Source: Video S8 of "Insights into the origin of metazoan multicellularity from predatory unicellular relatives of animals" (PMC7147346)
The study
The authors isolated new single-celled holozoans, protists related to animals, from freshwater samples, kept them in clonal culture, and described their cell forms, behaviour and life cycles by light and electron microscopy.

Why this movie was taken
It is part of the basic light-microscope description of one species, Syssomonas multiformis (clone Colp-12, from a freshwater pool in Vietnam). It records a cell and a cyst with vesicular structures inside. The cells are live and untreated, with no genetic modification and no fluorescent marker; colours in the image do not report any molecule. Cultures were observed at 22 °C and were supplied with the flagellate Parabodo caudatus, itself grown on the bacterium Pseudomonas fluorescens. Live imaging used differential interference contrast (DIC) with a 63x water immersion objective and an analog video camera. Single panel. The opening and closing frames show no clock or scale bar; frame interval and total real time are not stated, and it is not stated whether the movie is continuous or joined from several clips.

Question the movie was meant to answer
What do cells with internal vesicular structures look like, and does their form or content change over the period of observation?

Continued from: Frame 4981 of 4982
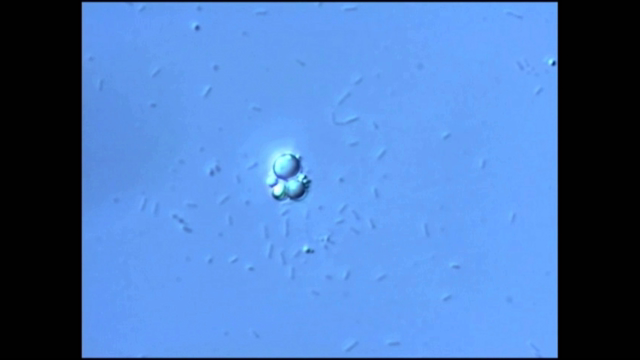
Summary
*Syssomonas multiformis* appears first as a motile, vesicle-packed cell with one flagellum (frames 1 to about 160). The next clip, at about 1.5 times higher magnification, shows a flagellate of similar size, about 15 µm across, staying in place among resting bacteria. Its flagellum bends and sweeps (171–1081), then swings one way around the unturning cell through about one full turn (1081–2881, with a pause near 1991–2251). Its visible length falls from about 45 to 10 µm, and only a 4–5 µm stub remains near 3016. This is probably winding beneath the cell and withdrawal. About ten rounded bodies, 3–4 µm across, crowd around a central one (3241).

After a gap near 3250, no flagellum is seen and the internal pattern differs. By day 4 (3826–4024) the cell is lumpy but not measurably smaller. In the views after the days 5–8 label it becomes irregular, then a cluster: about a dozen bodies near 4241, roughly eight at 4663, and four or five at 4771, including one large smooth sphere that persists to 4981. Fusion during slow degeneration is probable but was not filmed. No feeding, completed encystment or daughter release is seen.

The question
The movie answers this partly. Cells with vesicular structures are spherical and packed with rounded, refractile bodies; one such cell bears a flagellum and then loses it from view (1081–3331). Focusing upward shows the bodies as separate compartments (3241). Within clips, the body's form and contents do not visibly change. Between clips they do: the pattern differs after 3250, through rearrangement or rolling, the cell is lumpy on day 4, and the late cluster has fewer, larger bodies (4771, 4981). Shared landmarks support one individual from day 4 to the end, although it shifted by about a cell diameter before 4168. The link from the flagellate to day 4 is not shown, nor is what the bodies contain or whether the late cell is alive. No distinct cyst wall was resolved, so I cannot say which view is the cyst.

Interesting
1. The late bodies probably coalesce into smooth spheres (4661–4981). They could be lipid reserves or vacuoles persisting after cytoplasm is lost. I am moderately confident of merging, but not of content. Continuous time-lapse with a neutral-lipid dye, a membrane dye and a viability stain would test this.

2. The resting flagellate appears to wind its flagellum in beneath itself over one turn (1081–2881). A companion movie of this species shows the same process, labelled flagellum convolution under the cell body. I am fairly confident of the sweep and shortening, less so of the hidden coil. Imaging the glass-facing side with a tubulin label would show whether the axoneme coils, is resorbed or is shed, and whether such cells become amoebae or cysts.

3. Bacterial rods are about five times denser near the final remnant than far from it (4981), and were already crowded around the cell on day 4 (3898). Leaking nutrients could attract them or feed their growth, or they may simply have settled there; the early crowding does not need a dead cell. My confidence in the cause is low, from one field. Rod counts against distance over time, around living cells, remnants and inert beads, would test it.

